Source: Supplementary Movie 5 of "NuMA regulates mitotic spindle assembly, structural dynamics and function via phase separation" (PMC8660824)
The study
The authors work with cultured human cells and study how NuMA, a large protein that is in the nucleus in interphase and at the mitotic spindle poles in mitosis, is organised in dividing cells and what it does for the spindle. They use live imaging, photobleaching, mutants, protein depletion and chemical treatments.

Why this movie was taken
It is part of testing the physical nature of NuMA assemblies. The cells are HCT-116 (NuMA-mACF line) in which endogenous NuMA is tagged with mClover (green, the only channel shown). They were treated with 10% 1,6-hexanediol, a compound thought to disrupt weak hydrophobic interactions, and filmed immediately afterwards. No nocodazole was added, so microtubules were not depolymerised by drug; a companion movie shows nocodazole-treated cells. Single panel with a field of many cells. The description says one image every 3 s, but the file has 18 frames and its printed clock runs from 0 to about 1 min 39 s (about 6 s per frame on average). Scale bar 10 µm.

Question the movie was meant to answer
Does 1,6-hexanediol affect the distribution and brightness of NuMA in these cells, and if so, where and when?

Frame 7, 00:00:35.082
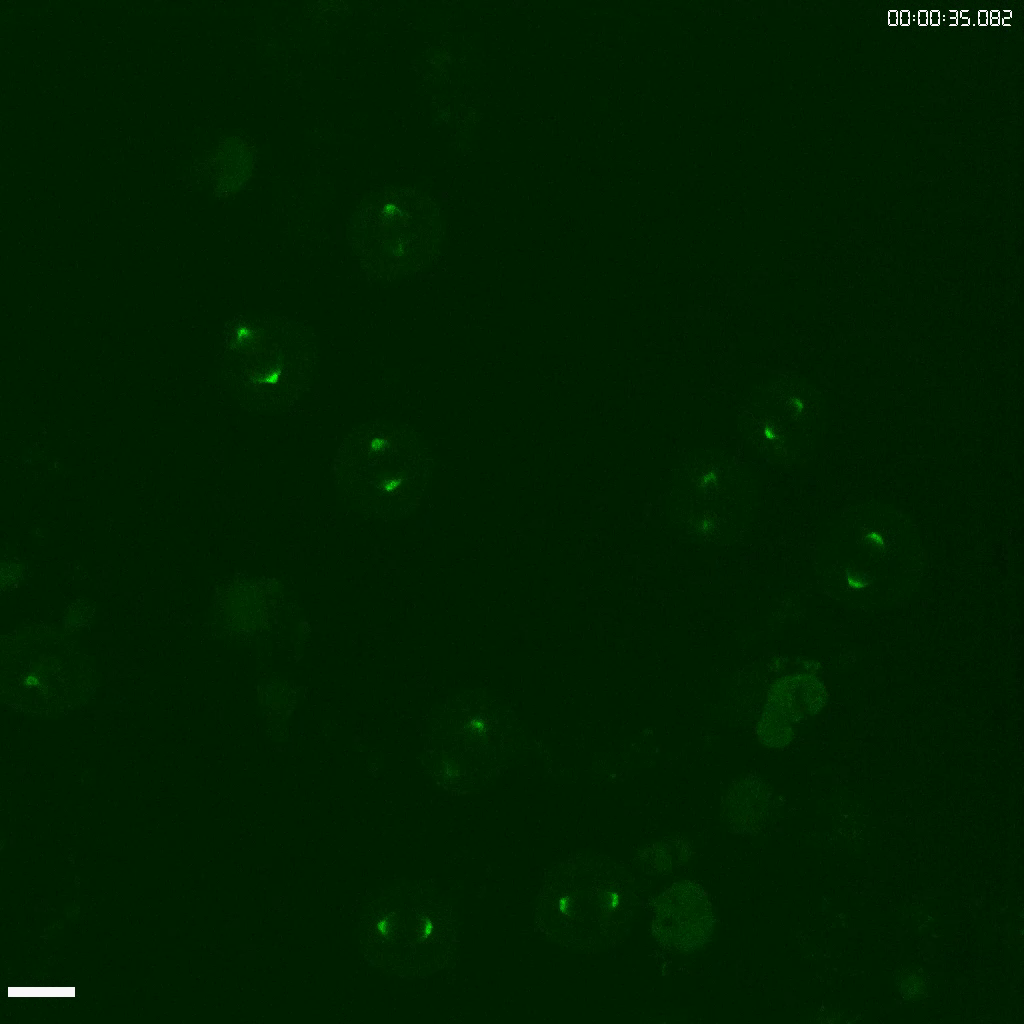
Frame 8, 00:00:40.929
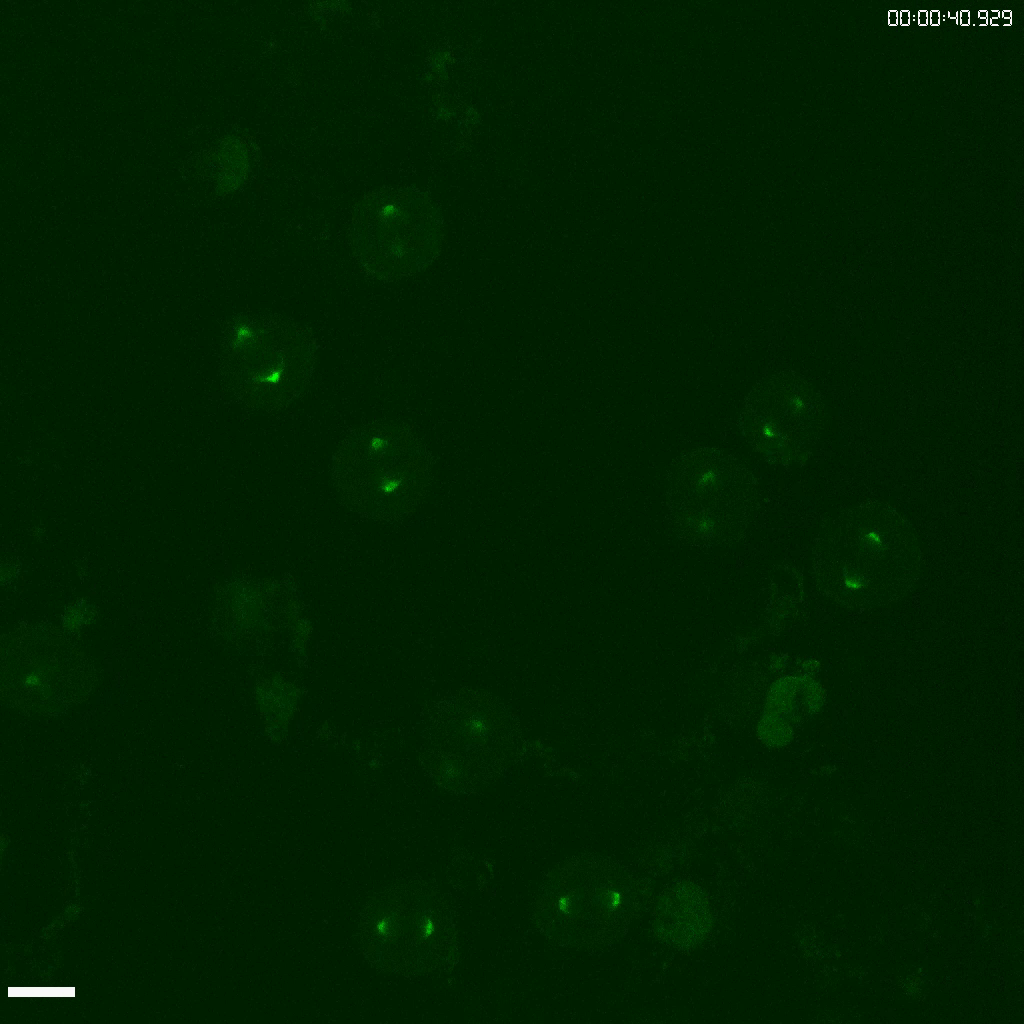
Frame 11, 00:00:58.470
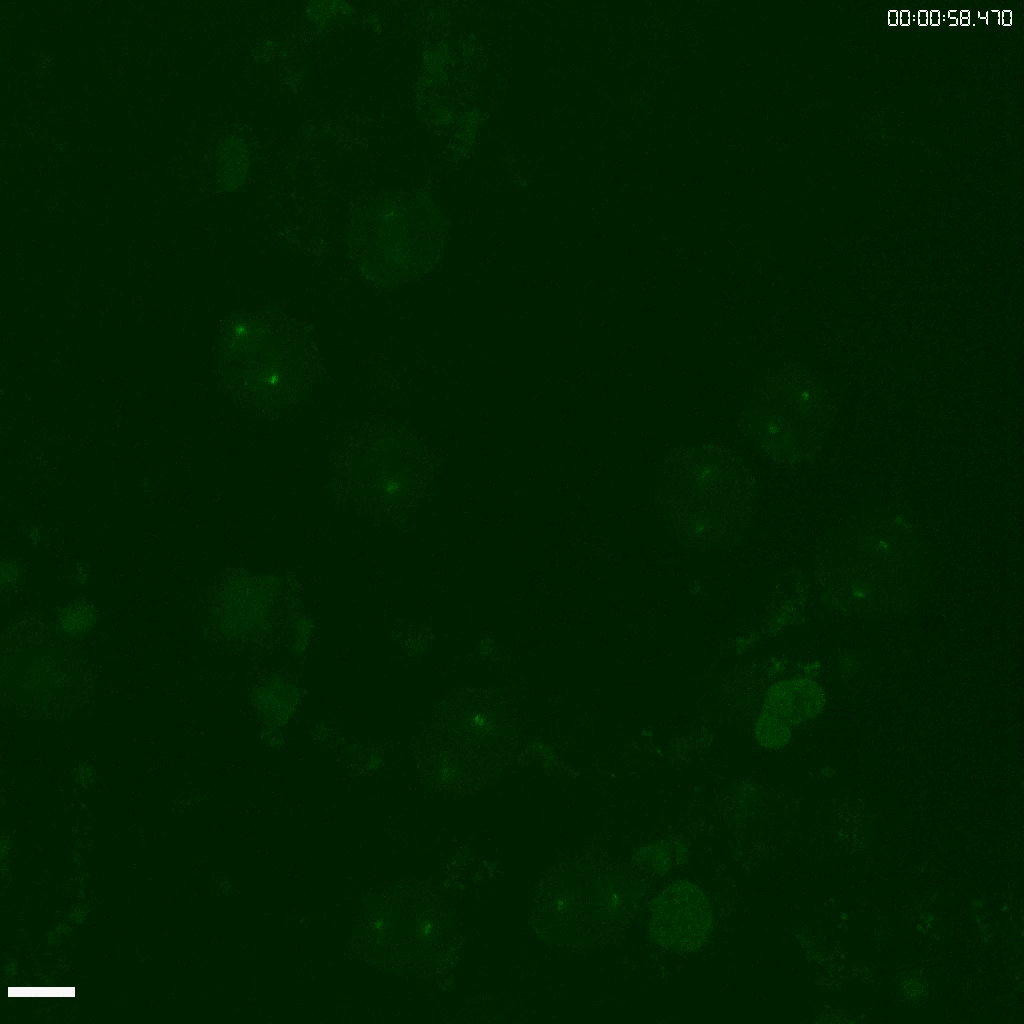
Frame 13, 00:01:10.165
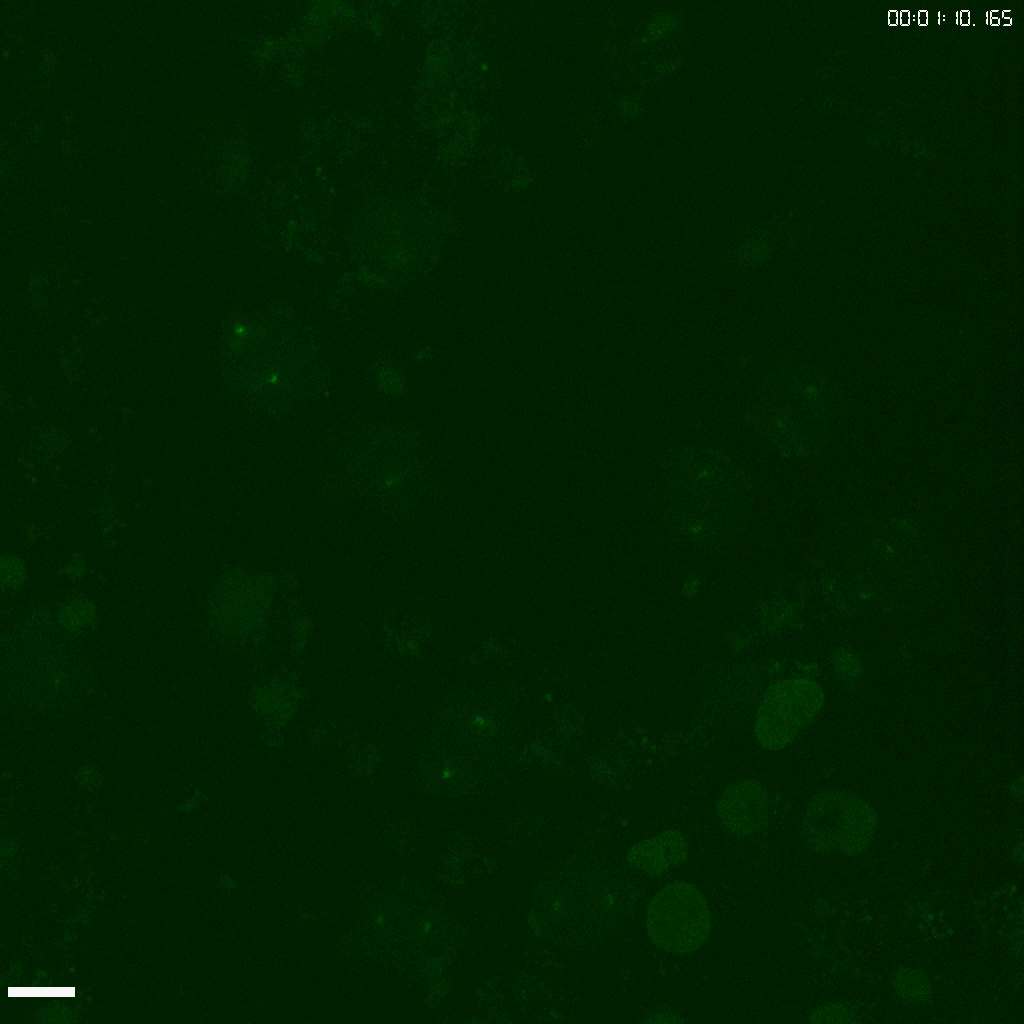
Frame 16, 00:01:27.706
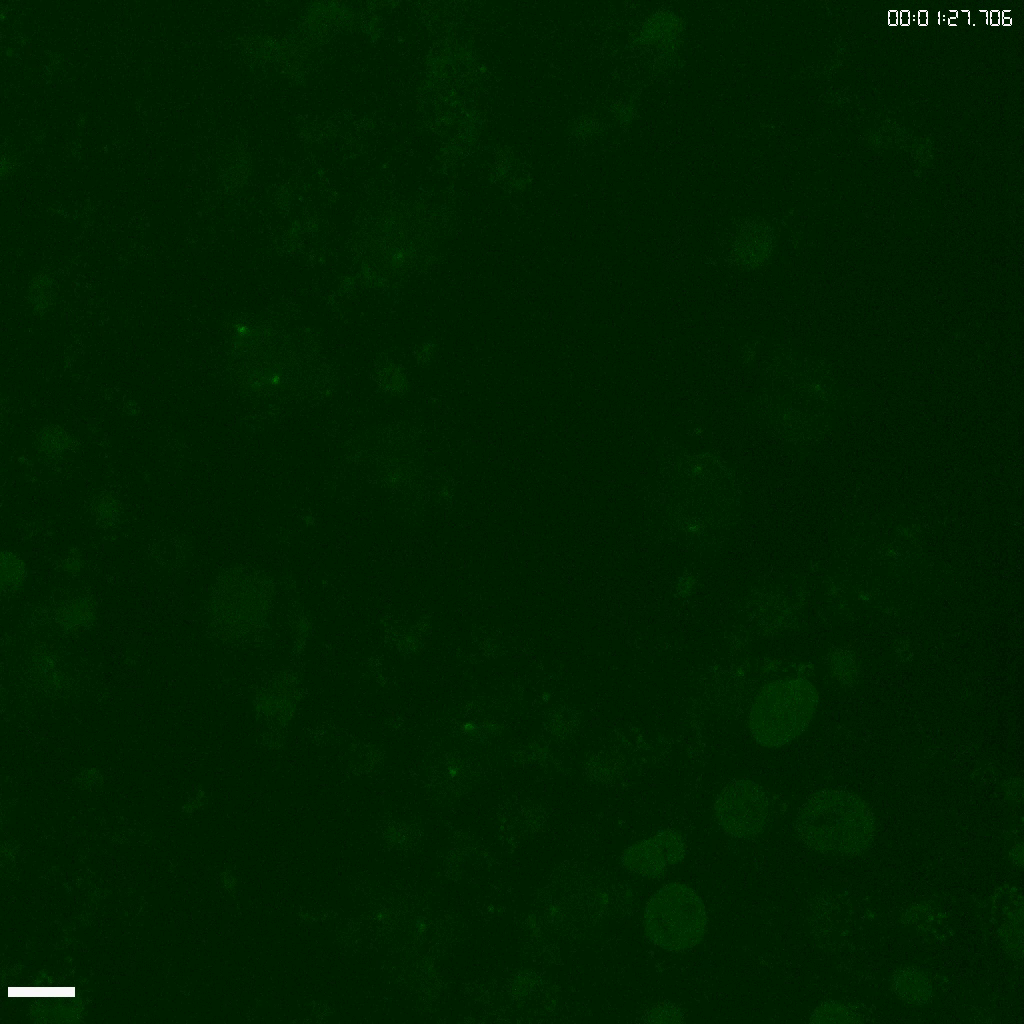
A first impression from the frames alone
The folded nucleus changes in two phases: brighter with a more open notch, then a smooth oval. Frames: the folded nucleus keeps its shape and fades slowly to frame 7. At frames 8-10 it brightens, its limbs look thinner and its notch more open. From frames 11-12 the notch fills, and by frames 13-14 the nucleus is a smooth, dimmer oval. The notes record the brightening and the smoothing separately and mainly blame the optical section. Established: 10% hexanediol is close to 0.85 M, a large osmotic load from a solute that can cross membranes, so a cell may first shrink as water leaves and then swell as the solute and water enter. Inference: brightening during shrinkage (concentration) and dimming during rounding (dilution, unfolding of the envelope) would fit one osmotic cycle. That would make brightness a poor measure of NuMA amount, in nuclei and mitotic cells alike. A focus excursion out and back remains a serious alternative.

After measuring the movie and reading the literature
A nucleus looks smaller, then rounder, in hexanediol
About 40 seconds into the movie one folded nucleus looks smaller and brighter for roughly 12 to 18 seconds and then becomes a larger smooth oval, but other nuclei nearby dim or vanish at the same moment, so a shift in height or focus cannot be told apart from water leaving and re-entering the cell.

Hexanediol at 10% weakens some protein assemblies and is also a large osmotic load. The flagged nucleus could be showing the second effect. The tests that would settle it (z-stacks, a volume marker, an osmotically matched solute, a vehicle addition) do not exist in these files, and several indirect tests came out against it.

What is seen is clear. The folded nucleus keeps a constant area for seven frames while fading. Between frames 7 and 8 (35-41 s) it changes abruptly: at frame 9 its section is 17% smaller (12-20% over nine settings) and its core is 1.5 times what the fade predicts. By frame 12 the area is 11% above the start and by frame 18 23% above, and the notch has closed into a smooth oval.

It is not general. In 4 of 4 nuclei visible before and after, the section is smaller at frame 9, but only 1 of 4 clearly brightens. The round nucleus below shrinks 24% and overshoots 12% while brightening 15-20%; the small and middle nuclei shrink and dim together and return by frame 12, and a large new nucleus then enters. That is what a shift in height or focus gives. In the companion 10% movie, 3 of 3 nuclei lose 30-39% of their area with brightness falling too. Of nine mitotic cells none clearly shrinks.

Brightness is a weak witness here. Corrected for fading, the folded nucleus's area-brightness product rises to 1.25 at frame 9 and stays near 1.4, so the section does not simply concentrate and dilute a fixed amount. Neighbouring granules brighten too at frame 8, frames 5-7 are compression-smoothed, and the final dimming needs nothing beyond the earlier fade.

Some evidence still favours a real deformation of the folded nucleus: its granules remain visible and its edge does not clearly soften at frames 8-10, and it becomes rounder gradually over about 50 s. But granule texture changes and dots below the round nucleus drop out. I give real volume or height change mixed with axial shift 0.47, focus alone 0.42, and a specifically osmotic cycle about 0.25.

The paper reports only droplet loss; Fig. 2c shows cropped mitotic cells. The nearest opened paper shows hexanediol condensing chromatin in live cells over minutes. What is left as new is a seconds-scale outline change in one nucleus, cause untested. A narrower caution stands: in this movie, single-plane brightness after about 40 s is not a clean measure of NuMA amount.

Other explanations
(1) Focus excursion out and partly back without volume change, 0.42. For: 2 of 4 nuclei dim as they shrink and return by frame 12, a large new nucleus enters by frame 13, dots below the round nucleus drop out, debris trails sharpen, texture of all 8 regions loses match with frames 1-4 across frames 8-10, Movie 6 dips look like this. Against: the folded nucleus brightens, its granules persist, and its rounding is gradual. Single-plane data cannot exclude it. (2) Tumbling or partial detachment giving a new section, 0.08. For: axes change, cells bleb, centroid drifts up to about 8 px late. Against: two nuclei smooth in step. (3) Codec, noise or display artefact, 0.03 for shape (nine settings agree), but it may contribute to the frame-8 brightness step. (4) Direct chromatin condensation by hexanediol could cause a shrink phase; it does not predict later enlargement; not separable here.

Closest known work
Nearest opened: PMC7898662 (passages): 5-10% 1,6-hexanediol condenses and immobilises chromatin in live human cells, with 2,5-hexanediol comparable on motion; same drug and dose, measured over minutes. My searches in it for nuclear volume, osmo, shrink and swell gave no hit. What would be left as new is only the seconds-scale change in section area and outline, seen clearly with brightening in one nucleus. PMC9655878 (passages): MxA condensates dissolve within 1-2 min in hexanediol or hypotonic buffer; nuclei in hexanediol not described in the passages read. PMC10308086 (one passage): tensed smooth lamina and osmotic resistance to volume change; different setting. Abstract only: PMC5590898, osmotic behaviour of stem cells with water and DMSO permeability; PMC7948595, PMC10376917, PMC8369800, hexanediol side effects. Shrink-then-swell with a permeant solute is established cryobiology knowledge.

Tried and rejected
First boxes missed the nuclei, discarded and redone. Came out against the osmotic reading: no mitotic shrinkage, 0 of 9 clear; clear brightening in 1 of 4 nuclei; 0 of 3 with opposite area and brightness during the Movie 6 dip; fade-corrected product not conserved in either main nucleus; late dimming explained by the earlier fade; correlation of area with corrected core only -0.55 (folded) and -0.36 (round) over frames 7-12; granule texture and dots not constant. My earlier use of the raw area x brightness product as support is withdrawn, because it ignored the fade. Edge slope falls to about 0.12 at frames 16-18, so late focus is not guaranteed. Ten searches found no paper describing this cycle in hexanediol.

